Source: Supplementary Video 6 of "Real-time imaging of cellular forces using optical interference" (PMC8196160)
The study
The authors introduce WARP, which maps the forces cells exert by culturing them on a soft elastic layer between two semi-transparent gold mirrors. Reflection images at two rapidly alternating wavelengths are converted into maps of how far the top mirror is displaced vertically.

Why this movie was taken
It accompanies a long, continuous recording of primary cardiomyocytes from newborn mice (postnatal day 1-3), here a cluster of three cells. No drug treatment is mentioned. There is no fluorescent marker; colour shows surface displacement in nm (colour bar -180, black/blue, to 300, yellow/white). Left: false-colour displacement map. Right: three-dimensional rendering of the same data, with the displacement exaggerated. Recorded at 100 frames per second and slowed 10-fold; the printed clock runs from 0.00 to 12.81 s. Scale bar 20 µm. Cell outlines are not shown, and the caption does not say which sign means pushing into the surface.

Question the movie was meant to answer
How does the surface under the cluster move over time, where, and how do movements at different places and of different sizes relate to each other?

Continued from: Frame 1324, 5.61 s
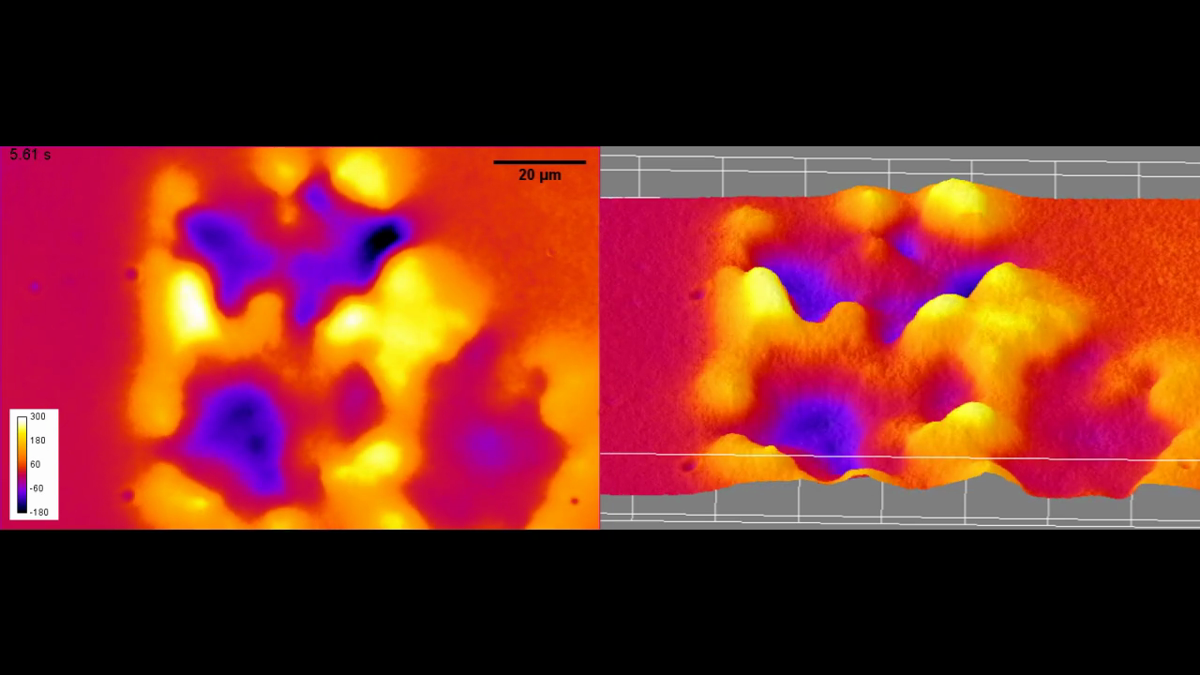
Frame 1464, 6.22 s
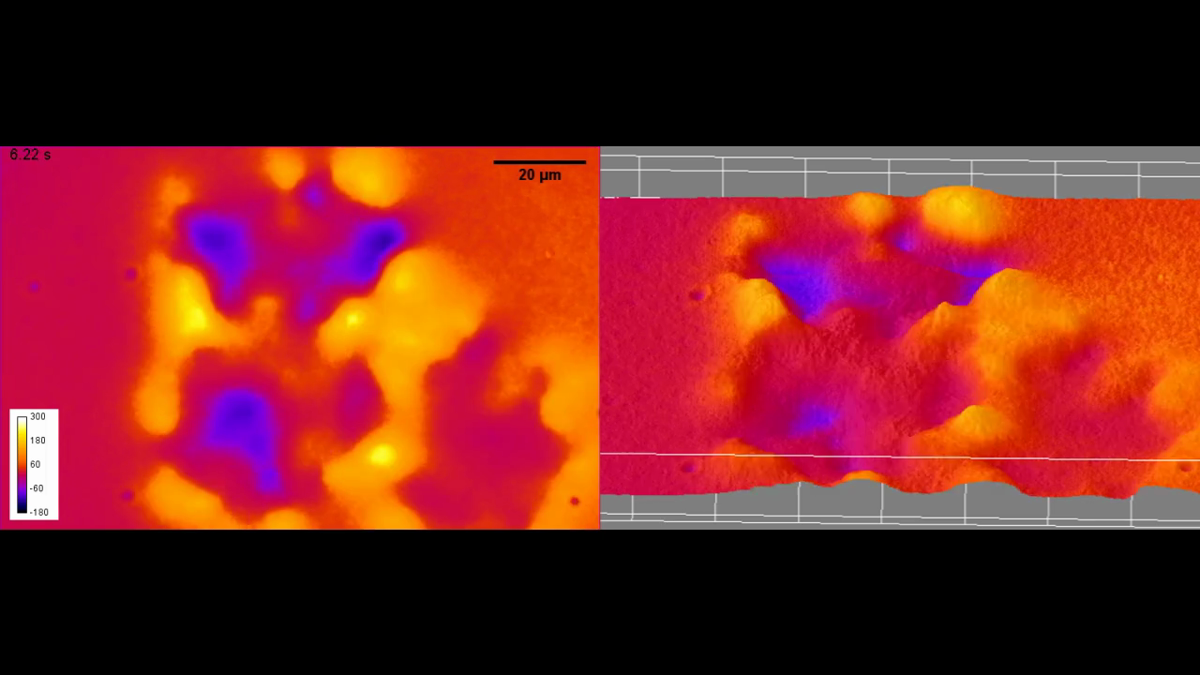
The cluster relaxes, rests and begins another beat about 0.6 s after the last, and relaxation again runs unevenly. By 5.71 s the cells' small sharp highs are gone and the two lower basins are round, while the star keeps its angular arms and usual tip. This order keeps recurring, so slower tension decay in the star's cell looks like a stable property. By 5.81 s only the familiar central dip and broad rise remain, fading slowly.

At 6.12 s the star's upper arm presses down faintly alone; at 6.15 s the opposite arm begins to dip, and by 6.18 s it is about 100 nm down with its paired high while the rest of the cluster is slack. By 6.22 s all three regions are loading. The upper arm, then the opposite arm, then the whole cluster is the order seen before the beats of 4.01 and 5.61 s, which strengthens an origin in the star's cell, though these sites might only respond early to an unseen pacemaker.

At 6.22 s the star's two outer arms are deep but its centre is nearly flat, and the third basin is barely lowered, so its cell may develop force a little later.

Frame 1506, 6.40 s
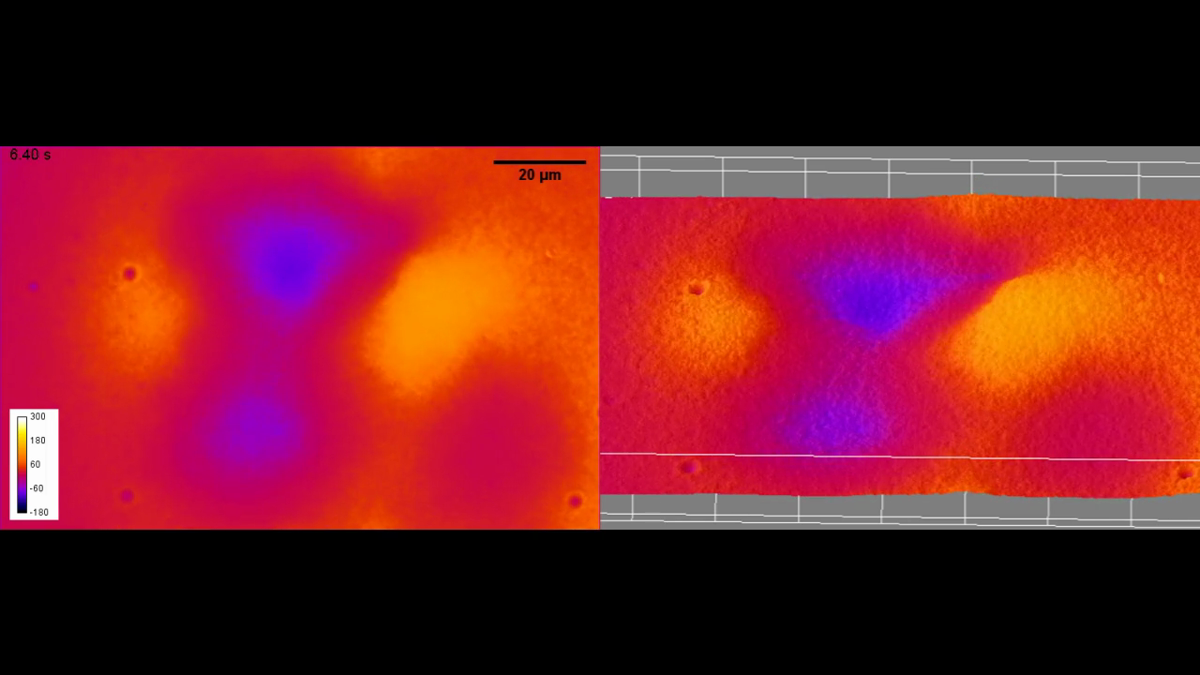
The cluster completes this beat in less than 0.2 s, and its regions neither peak nor relax together. By 6.25 s the star's cell is pulling hard, past the bottom of the scale at its usual tip, with highs beyond the top beside it. The basin below and the third basin keep deepening until about 6.29 s; the third was barely lowered at 6.22 s, so its cell probably develops force slightly later.

Between 6.25 and 6.29 s, several highs around the lower basins already shrink while the basins themselves deepen. Peripheral pulling and central pressing therefore do not rise and fall in strict proportion. Myofibrils may be unloading some edge adhesions while contraction still thickens the cell bodies, though that is a guess.

By 6.32 s the lower basins are round but the star stays jagged, the same order of relaxation as in earlier beats, which again fits slower tension decay there. At 6.40 s smooth dips and the broad rise remain, so recovery is unfinished.

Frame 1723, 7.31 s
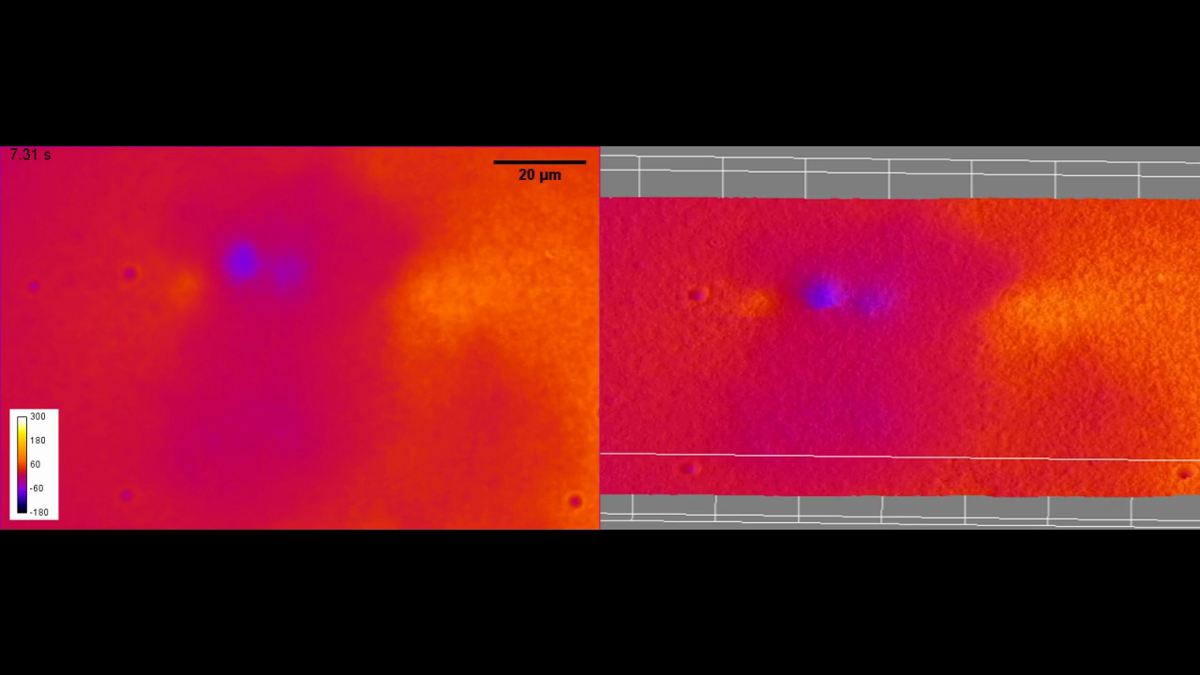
The cluster relaxes and then rests for about a second after the last contraction, the longest pause so far, until one small part of the star's cell contracts at 7.31 s. The broad rise and dips shrink quickly by 6.56 s and barely change after 6.86 s. The lower dip nearly disappears, while the central dip and the broad rise persist, again pointing to steady resting tension.

At 7.31 s a spot a few micrometres wide presses down beside the central dip, with a small high roughly 13 µm away toward the cluster's edge. The pairing suggests a short set of myofibrils pulling on its own adhesion, probably after calcium release confined to part of the cell, though an early beat onset is possible.

The same spot dipped faintly at 6.70 s and was slack by 6.86 s, with no beat following. If this is the same kind of event as in the upper arm, local contraction alone is not a reliable trigger.

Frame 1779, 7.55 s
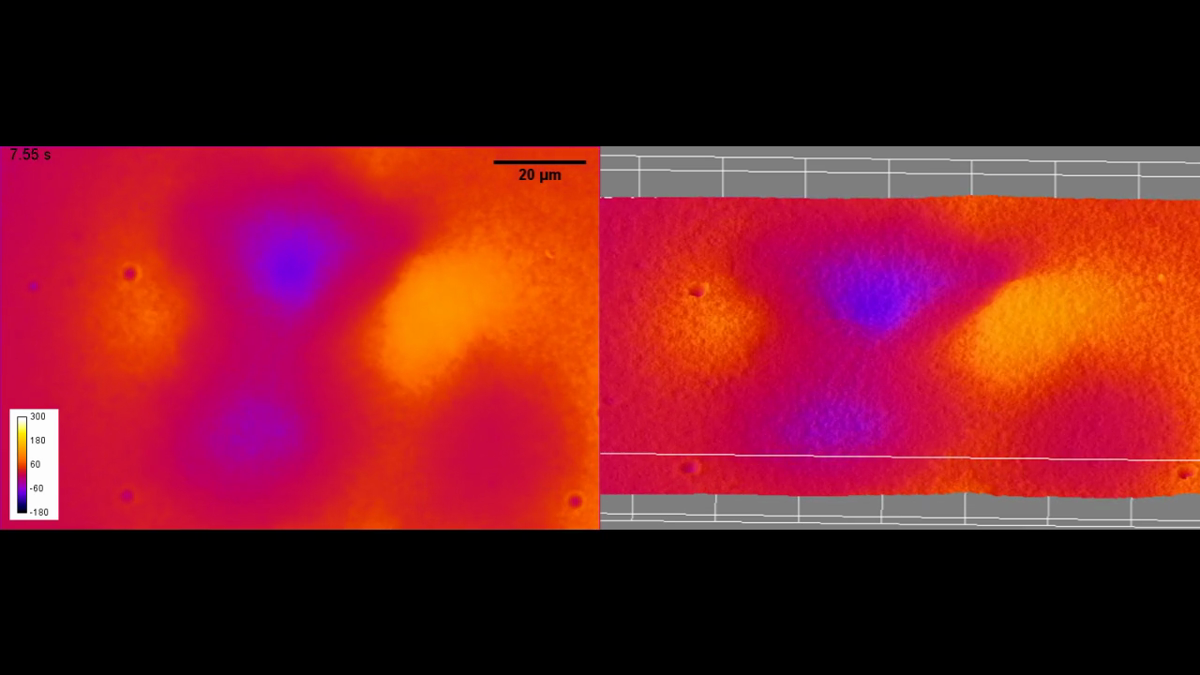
The star's cell carries its local contraction straight into a full beat of the cluster, roughly 1.1 s after the last. By 7.34 s the pressed spot has widened and its paired high has grown, while faint highs and outlines appear around the other regions, so wider activation is probably just beginning. By 7.42 s all three regions contract strongly, and the star and the basin below pass the bottom of the scale. The spot now lies inside the arm opposite the usual tip, and its small high has become one of the steepest peaks, which suggests that the local event loads the same myofibrils and adhesion the beat uses. A trigger role regains support, but this arm may simply respond first to an unseen pacemaker.

Relaxation is under way by 7.45 s. At 7.48 s the lower basins are round while the star stays jagged, the usual order. By 7.55 s only smooth dips and rises remain, as the sharp local pulling fades before the broader deformation.

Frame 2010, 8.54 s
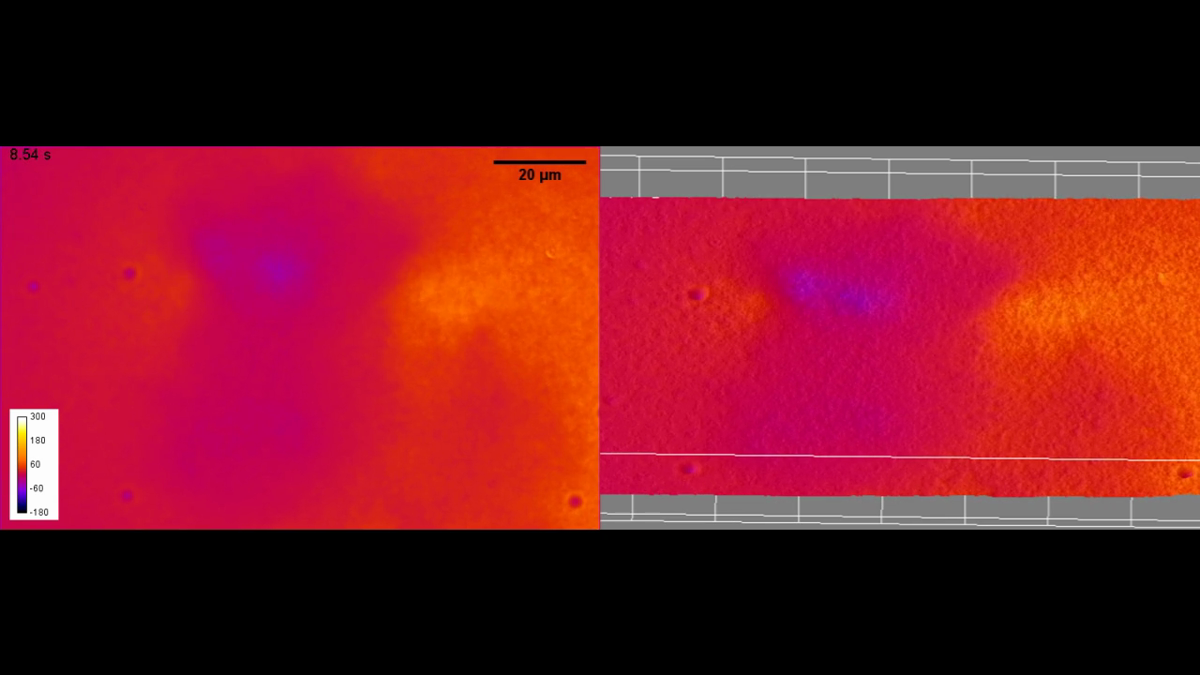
The cluster relaxes and then stays without a full beat for more than a second after the contraction at 7.42 s, now the longest pause, broken only by small local contractions. Most of the deformation is gone by 7.72 s. The broad rise and central dip then keep shrinking slightly until 8.38 s, so slow recovery of the cells or substrate probably adds to the steady resting tension I favoured earlier.

Several sites contract alone in turn. At 7.82 s the arm opposite the usual tip presses down about 70 nm with only a small high at the edge, and is slack within 0.1 s. The star's upper arm dips weakly at 8.13 s, and a small spot in the basin below the star at 8.23 s. No beat follows closely after any of them. Such isolated activity is therefore not limited to the star's cell, as expected if calcium can be released spontaneously in any part of the cluster, though sarcomeres oscillating on their own could look similar.

The arm opposite the usual tip contracts again at 8.49 s. By 8.54 s this pull is already fading, leaving a shallow dip with a small high at the nearby edge, and the lower basins are slack. This looks like another confined contraction, although a beat could still follow.

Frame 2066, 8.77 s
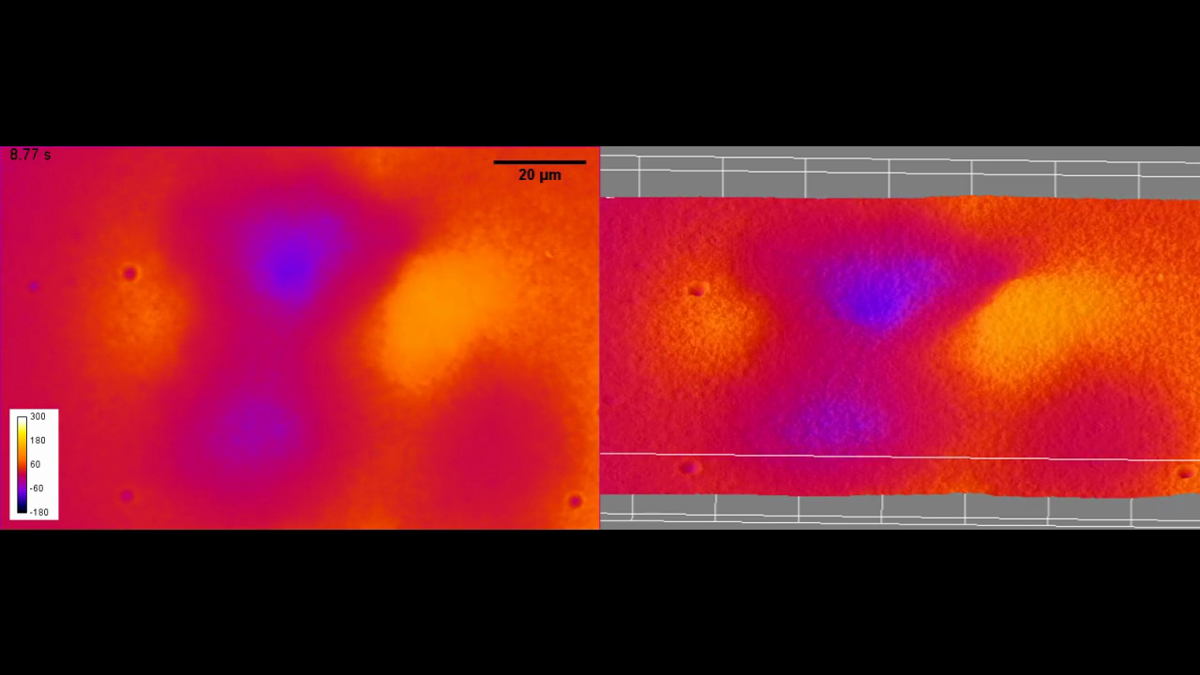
A full beat begins within 30 ms of the frame at 8.54 s: all three regions load by 8.57 s, ending the longest pause yet, about 1.2 s between strong contractions. The local pull in the arm opposite the usual tip had been strongest at about 8.49 s and was fading, so it came shortly before the beat but did not grow straight into it. By 8.57 s the usual tip and the basin below are deeper than that arm. The arm may have helped to excite the cluster with a short delay, or the two may share an unseen cause. The central dip flattens as the adhesions load, as at other onsets.

By 8.64 s the star and the basin below pass the bottom of the scale; the third basin again deepens only moderately. By 8.70 s both lower basins are round and shallow while the star stays jagged, so its slower tension decay persists after a long rest. At 8.77 s smooth dips and the broad rise remain, and recovery is unfinished.

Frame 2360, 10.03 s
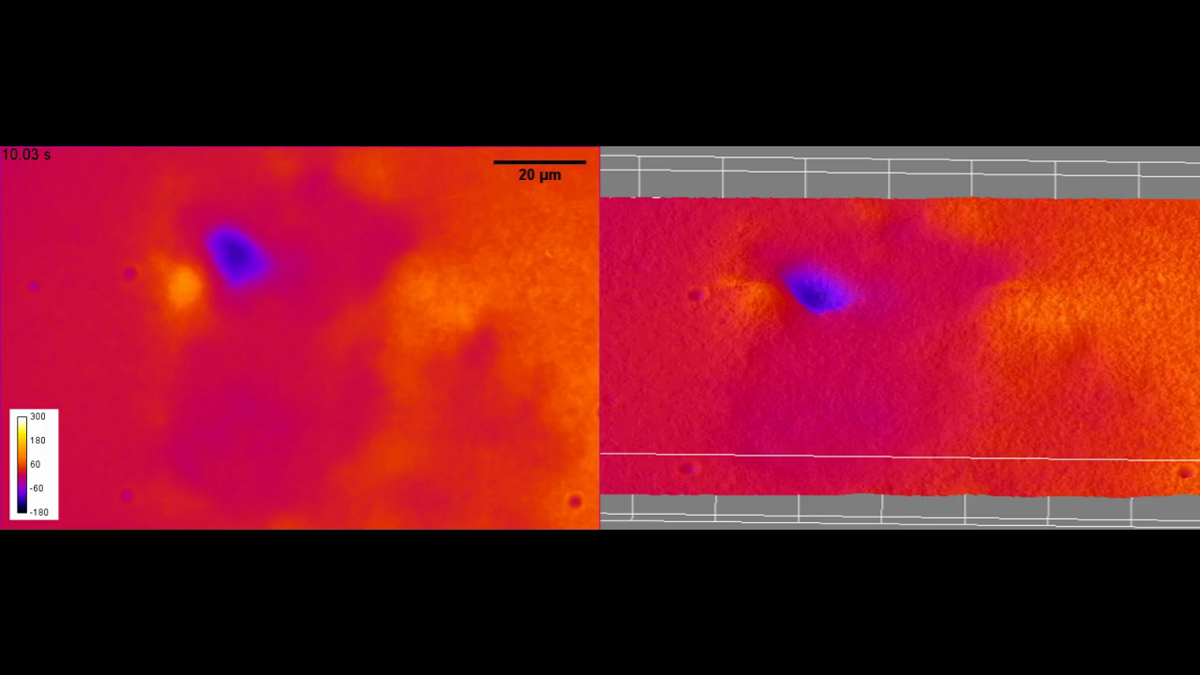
The cluster rests through its longest pause so far, then the star's cell contracts in one arm at 10.03 s, about 1.4 s after the last strong beat. The dips and broad rise shrink mostly by 8.98 s and barely change from 9.18 to 9.82 s, so what persists is probably resting tension. Recent intervals have lengthened from roughly 0.6 to 1.4 s, as a slowing spontaneous pacemaker would produce, though so few beats could also be irregular by chance.

The arm opposite the usual tip again leads, pressing down steeply with a paired high about 13 µm away near the cluster's edge, while the basins below stay almost flat. The central dip vanishes, the broad rise shrinks and breaks up, and faint outlines appear around the other regions, so this is probably the onset of a full beat. That this arm leads repeatedly suggests an early site of calcium release or faster myofibril loading; the mechanical map cannot separate these.

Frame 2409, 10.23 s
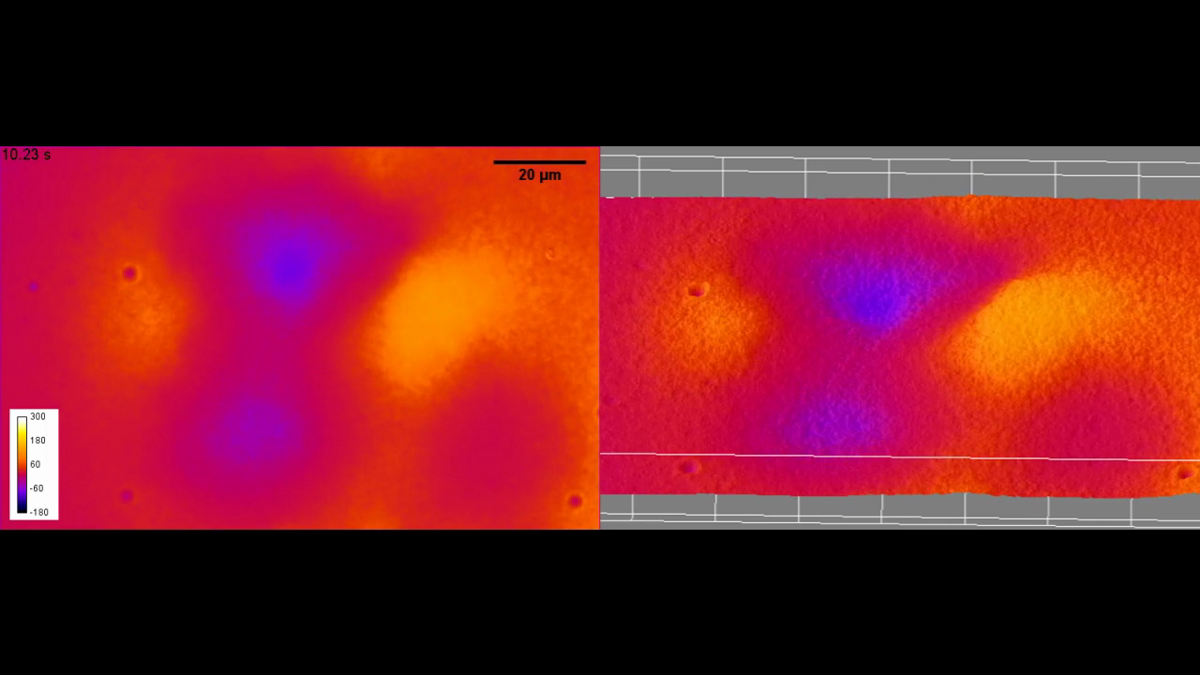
The star's cell was entering a full beat at 10.03 s: within 40 ms all three regions contract strongly, and the high paired with the early arm grows beyond the top of the scale, so the early pull probably uses the same adhesion as the full beat. The usual tip is already deeper than that arm, so the early lead again does not last.

The regions peak unevenly. Between 10.07 and 10.10 s the basin below the star passes the bottom of the scale and the third basin deepens, supporting slightly later force there. By 10.13 s several highs around the lower basins have shrunk while both basins stay deep, which repeats the mismatch at 6.29 s: edge adhesions probably unload before the cell bodies stop pressing.

At 10.17 s the lower basins are round but the star stays angular, as in earlier beats. The beat is strong after the longest rest, so the pause did not reflect failing contractility. Only smooth dips and the broad rise remain at 10.23 s.

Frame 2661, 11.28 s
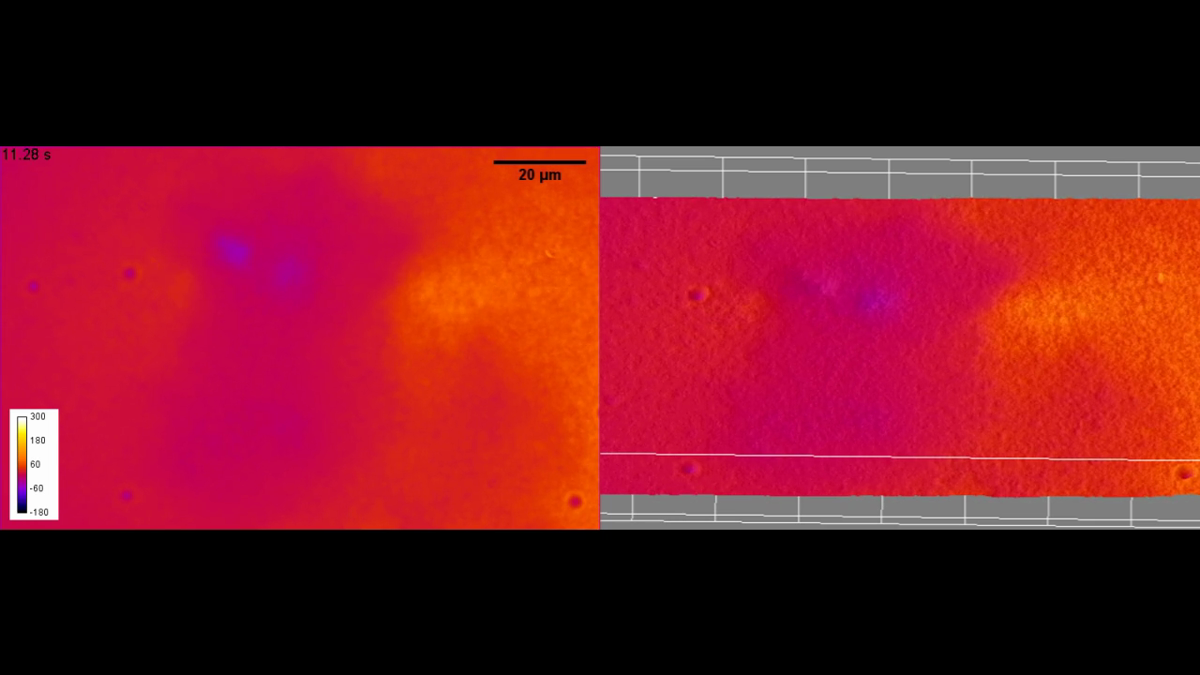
The cluster finishes relaxing and rests, and the star's cell contracts locally, clearly at 10.40 s and again weakly at 11.28 s. The broad rise and both lower basins have largely faded by 10.40 s, yet the arm opposite the usual tip presses down sharply there, paired with a small high about 13 µm toward the cluster's edge, as at 7.31 s. This pull is gone by about 10.46 s, and no full beat appears by 11.12 s. The arm reaches a similar depth to some pulls that led beats, but its paired high is only about half as tall as at 10.03 s. So contraction at the usual leading site need not excite the cluster, and weaker pulls may be the ones that stay confined. Coming only about 0.3 s after the previous beat, it may reflect spontaneous calcium release as the sarcoplasmic reticulum refills, with the membrane perhaps not yet re-excitable. Both are guesses.

From 10.61 to 11.12 s the central dip and broad rise change little, again suggesting resting tension.

At 11.28 s the same arm presses down weakly, slightly farther from the central dip. The other regions stay slack and the broad rise stays intact, so this could be another confined contraction or a very early beat onset.

